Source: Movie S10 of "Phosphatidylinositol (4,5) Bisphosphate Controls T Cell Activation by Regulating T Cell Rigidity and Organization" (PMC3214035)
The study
The authors change the level or location of PIP2 in primary mouse T cells, by overexpressing or knocking down the PIP5K enzymes that make it or by blocking access to it, and test how this affects the T cell's response to an antigen presenting cell (APC).

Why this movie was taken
It is the PIP5K γ knockdown example in a set examining actin during T cell/APC contact. A 5C.C7 T cell expressing actin-GFP and an shRNA against PIP5K γ (both γ87 and γ90 variants) meets a CH27 B cell lymphoma APC with 10 µM MCC agonist peptide, at 37°C. The caption describes DIC on top and, below, a top-down maximum projection of the actin-GFP fluorescence in rainbow false colour (blue low, red high). The two frames supplied show only a grey, DIC-like view, so it is unsure whether this file includes the fluorescence panel. Frames are 20 s apart, played at 2 per second; 34 frames. No scale bar given.

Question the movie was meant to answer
When PIP5K γ is knocked down, how do the T cell's shape and actin distribution behave over time around contact with an APC?

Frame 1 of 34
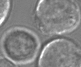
A T cell is about to test whether neighbouring B cells carry its antigen, with its supply of PIP2 deliberately impaired. The 5C.C7 T cell receptor recognises MCC peptide on MHC class II of CH27 cells. Normally, engagement triggers rapid actin polymerisation: the T cell spreads over the APC, flattens against it, and gathers actin at the interface, mostly at its edge. PIP2 in the inner plasma membrane supports this by recruiting and regulating actin-binding proteins, anchoring the cortex to the membrane, and serving as substrate for PLCγ and PI3K. PIP5K γ is one of the enzymes that make it, so its knockdown asks how cell shape and actin depend on that pool.

At this point no spread, mature T cell/APC couple is evident. The smaller, round cell is probably the T cell, judging by size alone; the larger cells would be CH27 cells. It is smooth and has no obvious leading lamella or uropod, and only a narrow gap or light touch separates it from the large cell beside it. Its opposite side is flattened against another cell, which could be adhesion or simple crowding. The upper large cell has an uneven, ruffled margin facing it. DIC-like contrast reveals outlines only, so actin-GFP distribution cannot be judged here.

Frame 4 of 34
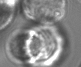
The presumed T cell goes from loose apposition to close physical contact with a neighbour, but this does not yet show an activated synapse. At first its smooth border dents slightly where it faces the lower large cell. Its opposite side rounds up once the cell pressing there is gone, so that earlier flattening was probably crowding or a weak, reversible adhesion. Its outline then becomes indistinct at the junction with the large cells, consistent with touching membranes.

In the last 20 s the arrangement changes abruptly: a second cell lies partly over or under the presumed T cell, whose smooth free margin stays almost in place. The lens-shaped zone between their bright margins is most simply their overlap in depth. The second cell is probably the lower large cell, a likely CH27 APC, because that cell's former place is now empty; it would have moved roughly two-thirds of a T cell diameter. It looks smaller than before, but its heavy rim suggests that it now sits at a different height.

Neighbouring cells also shift and focus changes, so rolling or passive displacement is likelier than actin-driven spreading or engulfment. Impaired PIP2 supply could weaken actin-driven adhesion, but these frames cannot test that.

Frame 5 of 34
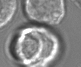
The two overlapping cells stay together and the likely APC slides further across the presumed T cell, so their contact now looks more like a lasting association than a chance collision. The APC's leading border advances while the T cell's far border hardly moves, and the zone shared between them changes from a narrow lens to a broad oval. The T cell is still recognisable by its smooth free margin, unchanged in place since before contact. The neighbours shift little, which argues against field drift and makes my earlier preference for passive displacement less secure.

Active movement of the APC or pulling by the T cell could produce this within 20 s, but rolling, settling or a focus change could too. The APC's trailing border follows by a slightly smaller distance, so it may also have flattened a little. The T cell itself does not crawl: its body stays put and its outline keeps the same width.

The upper large cell now has a crisp border and a clearer gap from the pair, so its earlier blurred junction was probably not firm adhesion. If the knockdown limits PIP2, it has not visibly prevented close contact; actin remains unseen.

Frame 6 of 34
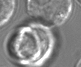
The two cells now behave as a linked pair, moving together while staying overlapped. The shared inner border, the presumed T cell's free margin and the APC's outer border all shift the same way, the outer one a little further, so the pair becomes slightly more compact; the rapid sliding of the previous interval has slowed. The inner oval has an almost complete rim because two outlines close it: the APC's border lies across the T cell, and the T cell's hidden border shows through the APC. The overlap now covers about two-thirds of the T cell's width, and the T cell's outline still has the width it had before contact, so it has not flattened or spread beneath its partner.

The upper large cell swings or broadens in the opposite direction and its angular lower corner rounds out, so uniform field drift cannot explain everything. A faint strand now joins that corner to the pair, possibly a membrane tether or fine protrusion, though an optical fringe could mimic it. Adhesion thus seems to persist under the knockdown, but whether actin drives or stabilises it cannot be seen.

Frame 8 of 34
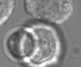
The two cells keep their contact but partly slide back off one another, so the attachment is reversible rather than steadily spreading. Little changes in the first 20 s. In the next, the likely APC moves outward almost as a unit: both its outer border and the border lying across the T cell shift the same way, while the T cell's far margin stays put. Their overlap narrows from a broad oval, about two-thirds of the T cell's width, to a lens less than half as wide.

Because the APC moves with only a small gain in width, translation or rolling explains this better than retraction of a flattened lamella. Its lower outer corner becomes angular, perhaps a small actin-driven protrusion, though this is too slight to show polarised crawling. The strand toward the upper cell is gone, so it was transient or an optical fringe.

The slip says little about the knockdown. PIP5K γ has been linked both to promoting LFA-1 affinity and T cell arrest and, for its γ90 form, to restraining LFA-1 adhesion (reviewed in PMC4865508), so looser or firmer contact could be expected. The moving partner is also the APC, whose PIP2 is not altered.

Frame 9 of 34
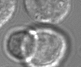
The likely APC now changes shape rather than simply sliding: it lengthens away from the presumed T cell while staying attached. Its outer border advances clearly, but its border across the T cell barely moves, so the overlap narrows little and the APC becomes a wider oval. That weakens my earlier reading of pure translation or rolling, at least for this interval.

The APC's upper side lowers and slopes, so the lengthening comes partly with flattening there. The upper large cell has a fuller lower margin facing that side and could be pressing on it, while rotation of an uneven cell would look similar. Active cortical actin remodelling is also possible, with protrusion away from the contact or contraction squeezing the sides. No distinct thin lamella appears at the advancing border, so I would not call it crawling.

The T cell does not take part visibly: its outline remains a near-circle that continues, faintly, beneath or above its partner. The lengthening therefore reports on the APC, which carries no knockdown, and gives no test of T cell actin.

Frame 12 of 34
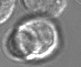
The likely APC gives up its elongation, rounds up and then climbs further over the presumed T cell, so its outward reach in the last note was a brief shape fluctuation rather than sustained protrusion away from the contact. Its outer border pulls in during the first 20 s, as cortical tension would do, though rotation of an oval cell could look the same. Little else moves until the final 20 s, when it shifts quickly across the T cell and up against the upper large cell. Its rim is heavy and its outline small as it does so, which suggests a cell riding at a different height or standing taller.

The T cell's far margin stays almost in place while the overlap widens again. The lower junction between the two moves less than the upper one, which travels along the T cell's border, so the APC seems to pivot over its partner. Adhesion therefore probably holds locally while the rest of the interface slips. New coarse ridges in the overlap could be membrane ruffles or a change in cell height. The T cell shows no spreading of its own, but its actin remains unresolved.

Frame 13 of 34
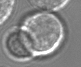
The pair pulls partly apart again within 20 s but stays joined, so the climb in the last note was another short-lived excursion. The likely APC shifts away from the presumed T cell and toward the upper cell, which moves the same way, while the T cell's far margin stays put. The overlap shrinks from a broad oval to a narrow band with fairly straight sides. The lower junction now moves more than the upper one, so contact points on both sides can slip.

The APC also becomes rounder and looks larger with a thinner rim, and the coarse ridges vanish, so they were probably overlapping surfaces or a height effect rather than lasting ruffles. With both outlines clearer, the T cell is plainly the smaller, smoother cell, which supports the identities I gave them. The straight band is probably still overlap, because the T cell's border through it lies close to where its near-circular outline would run, though a flattened interface seen obliquely could look similar. Whether actin gathers there remains unseen.

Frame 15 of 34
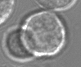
The pair stays attached while the likely APC deforms and broadens; the presumed T cell shows little response. In the first 20 s the APC pushes an angular shoulder outward on the side away from the contact and its upper flank straightens, while its border across the T cell hardly moves. By the next frame the shoulder has softened, but the cell remains broader and its top is pressed closer to the upper large cell. Cortical remodelling within the APC probably contributes, though pushing by that neighbour, rotation or a focus change could add to it.

The APC's border facing the T cell is now crisp and bulges toward it, and the T cell's own border shows through behind it, so the two still overlap rather than meet at a flattened interface. The T cell keeps a smooth, rounded free margin. That is no sign of failed actin assembly: in these couples the actin lamellum is a sheet reaching from the interface into the T cell (PMC4523178), which an outline cannot show, and control T cells in this study also round up after coupling. Adhesion persists, but neither its strength nor actin is visible.

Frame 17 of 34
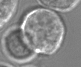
The couple holds while the likely APC remodels its outline again, losing its recent shoulder but keeping the breadth it had gained. Its upper flank, straight beside the neighbouring large cell, first bulges outward and then becomes a smooth dome, while its lower end narrows. Cortical tension could restore roundness this way, but the upper cell also shifts aside, so relief from its pressure may contribute. Rim and interior contrast change as well, so some of this could be a change in height or focus.

At the interface, the APC border that bulged toward the presumed T cell flattens into a straighter diagonal, and the overlap narrows modestly. The upper junction hardly moves, while the lower one shifts along the APC's underside, bringing slightly more of the T cell into view. This could be mild T cell spreading, but APC withdrawal explains it as well. The T cell's far margin remains broadly rounded, with a slight new corner and no distinct protrusion. Contact therefore persists without a clear change in how far the T cell spreads, and whether PIP2 shortage limits actin here remains untested.

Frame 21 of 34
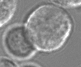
The couple stays joined and starts to separate in depth, as the likely APC moves off the presumed T cell toward an edge-to-edge position. The APC broadens away from the T cell over 40 s, with an angular outer shoulder, draws back over its partner in the next 20 s, then extends again as a rounder cell toward the upper neighbour. Its rim thins as it moves out and thickens when it returns, so the swings in size are probably partly changes in height; cortical relaxation and contraction could add to them.

The two edges of the contact stay nearly in place through most of these swings, and only the upper one shifts modestly outward at the end. Local adhesion therefore probably resists the APC's movement. The overlap disappears, returns as a broad lens and narrows again. When it disappears, the T cell's contact side looks flattened along a border spanning most of its width, so the T cell already has a broad interface rather than a small point of attachment.

The T cell stays compact and loses its slight corner. Control T cells look equally compact once coupled, so this alone does not show weak spreading under the knockdown; actin remains unseen.

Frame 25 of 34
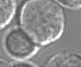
The likely APC now pivots around the presumed T cell without detaching, and the two cells meet edge to edge along a broad, nearly straight contact. The APC first draws up and away, its underside tapering briefly to the lower junction as though held there, then rounds up before shifting again and pulling in its outer flank. Around the middle of this interval the two centres lie about one T cell diameter apart, so almost no overlap remains. The T cell's far margin hardly moves, so the APC accounts for most of the motion.

The APC's bulge across the T cell gives way to a nearly straight diagonal border, and no overlap lens returns in these 80 s. Both ends shift and the span shortens slightly, so the interface rotates rather than grows. This persistence makes a genuinely flattened adhesive interface more plausible than before.

The border spans roughly 0.7 to 0.8 of the T cell's diameter, at least as much as the roughly 0.6 typical of the coupled control T cells. The T cell is therefore not visibly short of contact under the knockdown, though actin enrichment at this border cannot be judged.

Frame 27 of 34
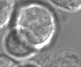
The likely APC draws its outer flank in and moves back over the presumed T cell, so the couple changes from edge-to-edge to overlapping without any clear T cell spreading. Over the first 20 s the APC shifts down and its border across its partner stays nearly straight; over the next it narrows, becomes rounder and bulges across. Cortical contraction could do this, but its heavier rim, with contrast also changing in neighbouring cells, suggests a change in height or focus as well.

The straight border is now replaced by a lens between two curved edges. The upper end of the contact barely moves, while the lower end slips along the T cell's underside, so adhesion persists as the interface turns. The flattened interface may have been peeled apart, or it may now simply be seen obliquely because the APC has tilted over it; the frames do not separate these.

The inner edge is most simply the T cell's own border showing through the APC, since its far margin stays rounded and still and its outline keeps the same size. This excursion belongs to the APC, so it does not show that PIP2 shortage destabilises the T cell's side; actin remains unseen.

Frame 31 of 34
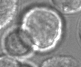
The couple survives another cycle of overlap and separation, with the likely APC supplying most of the movement. In the first 20 s the APC stretches over the presumed T cell, its bulge covering more of it and its lower flank straightening; its outline is narrow and its rim heavy, as if it stood high. Over the next 40 s it draws back and lengthens toward the large cells above, until only a single border separates the two and nearly the whole T cell outline shows. It then rounds up and shifts outward, and a narrow lens of overlap returns.

Both ends of the contact slip and its span shortens modestly, yet it still covers about two-thirds of the T cell's diameter. Cortical contraction in the APC, pulling against lasting adhesion, could do this, though crowding, a height change and a focus change probably contribute.

The T cell's far margin stays put; a slight corner near the lower neighbour probably reflects pressing. Adhesion outlasts the swings, and the T cell neither spreads further nor rounds off its partner. Coupled control T cells also keep a rounded free side, so this shape cannot be credited to reduced PIP2, and actin remains unseen.

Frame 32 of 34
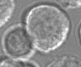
The likely APC pulls off the presumed T cell once more and broadens away from it, so the lens of overlap that had just returned lasts only briefly. Its outer flank moves outward much further than its border beside the T cell, so the cell looks wider as well as displaced. Cortical relaxation could allow this within 20 s, but its thinner rim and the altered neighbours suggest that settling to a different height or a focus change exaggerates the size.

The lower end of the contact barely moves while the upper end shifts outward with the APC, so adhesion probably holds best low on the interface this time. The APC's border there is blurred and slightly notched around the T cell, which now shows an almost complete circular outline. The T cell therefore seems to stay rounded while its partner yields to it, and its far margin remains still. A T cell cortex stiffer than the APC's could give this shape, as could simple separation at one focal level. It does not by itself show poor actin-driven spreading under the knockdown, because actin is still unseen and the contact remains broad.

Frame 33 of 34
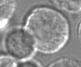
The couple now fits together more closely: the likely APC's border curves around the presumed T cell's rounded front. The notch seen 20 s earlier has become a broad indentation with sharp corners at both ends, while the straight-line distance between those corners stays similar, so the contact deepens more than it widens. The T cell's contact border still runs close to the near-circle traced by its free margin, so the APC appears to take the T cell's shape rather than the reverse.

The APC's softer cortex yielding as it settles back could produce this, and so could actin-driven pushing by the T cell; the outline cannot tell them apart. The APC draws its top down and its upper flank straightens toward the contact while its outer flank stays about where it was, so it probably contributes. A darker zone inside the T cell beside the interface may be APC overlap, and changed contrast in neighbours suggests a focus shift.

The T cell's free margin still shows no protrusion. This knockdown cell therefore makes close contact, but one frame cannot show a stable fit, and actin remains unseen.

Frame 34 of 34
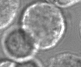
The couple ends the movie attached, as the likely APC shifts up and toward the presumed T cell's side and their contact turns slightly. Its whole outline moves together and keeps a similar width, so translation or rolling explains this better than contraction. Neighbours on that side also rise, suggesting shared displacement, yet the T cell's lower margin stays put.

The two contact corners slip in different directions but remain about as far apart, so the interface has not spread. The indentation is shallower and its upper part straighter, so the deep fit in my last note was at least partly transient. A darker band along the T cell's contact side is probably APC overlap. The T cell's free side remains rounded.

Across the movie, adhesion outlasts repeated slipping, and the couple goes from deep overlap in the first minutes to a mostly edge-to-edge contact that still spans about two-thirds of the T cell's diameter or more. The T cell stays round throughout, as coupled control T cells do. What differs is that it was already round before contact, whereas those controls arrive elongated. With one couple and no visible actin, that cannot be attributed to PIP5K γ knockdown.

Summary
In this system, antigen recognition normally drives actin polymerisation that spreads a T cell over its APC, and PIP2 made partly by PIP5K γ supports that actin and its membrane anchorage. At the start (0 s), the small, smooth, round cell, probably the T cell, lies separate from or barely touches its neighbours. By 60 s a larger cell, probably a CH27 APC, overlaps it, and the pair stays joined to the end at 660 s.

The APC does nearly all the moving, while the T cell keeps an almost fixed circular outline. The APC first rides deeply over or under the T cell: overlap reaches about two-thirds of the T cell's width at 100-120 s, narrows at 140 s and widens again at 220 s. It then moves off, with swings, until the two meet edge to edge at about 420-500 s, when the border is nearly straight. Overlap returns at 520-540 s and shrinks again; the APC's border is indented around the T cell at 640 s, less so at 660 s. The APC looks smaller whenever its rim is heavy, so part of its apparent contraction and broadening is probably a change in height or focus.

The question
The movie answers the shape half partly and the actin half not at all. The presumed T cell stays attached and rounded. Its contact is broad: when the border is clear of overlap, it spans roughly two-thirds to four-fifths of the T cell's diameter (frames 22-26, 30, 34), at least as much as the roughly 0.6 typical of two control couples from the same study. Control T cells also round up after coupling, so a compact shape does not show weakened spreading. Two features differ from those controls: this T cell is already round before contact, whereas they arrive elongated, and its APC slides over it repeatedly. One knockdown couple cannot link either to PIP5K γ, and crowding or cell-to-cell variation would look similar. Actin-GFP is not visible in any frame, so its accumulation, edge enrichment and timing remain unknown. The actin lamellum of such couples lies inside the T cell (PMC4523178), so its outline is no substitute. Cell identities rest on size and texture.

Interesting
First, the likely APC repeatedly shrinks with a heavy rim over the T cell and enlarges with a thin rim beside it (frames 4-12, 19-28, 31-32). It may be rolling up and settling, or rounding by cortical contraction. I am fairly sure of the pattern but unsure of the cause. Label both membranes, image in 3D, and compare APCs alone, without peptide, and with control T cells.

Second, adhesion outlasts slipping: the contact's edges shift and the interface turns without detaching (frames 12-13, 25-31). Integrin bonds may turn over, or hold without firm cortical anchorage. PIP5K γ is reported both to support LFA-1 affinity and, as γ90, to restrain LFA-1 adhesion (reviewed in PMC4865508), so the direction is open. I am fairly sure of the persistence, but the mechanism is a guess. Block LFA-1, image labelled talin, and measure detachment force in control and knockdown pairs.

Third, the APC border curves around a T cell that stays round (frames 32-34). The T cell's cortex may be stiffer than the APC's, or the T cell may push. My confidence is low because overlap and focus could mimic it. Measure cortical stiffness of control and knockdown T cells, and image actin-GFP with an APC membrane dye in 3D.

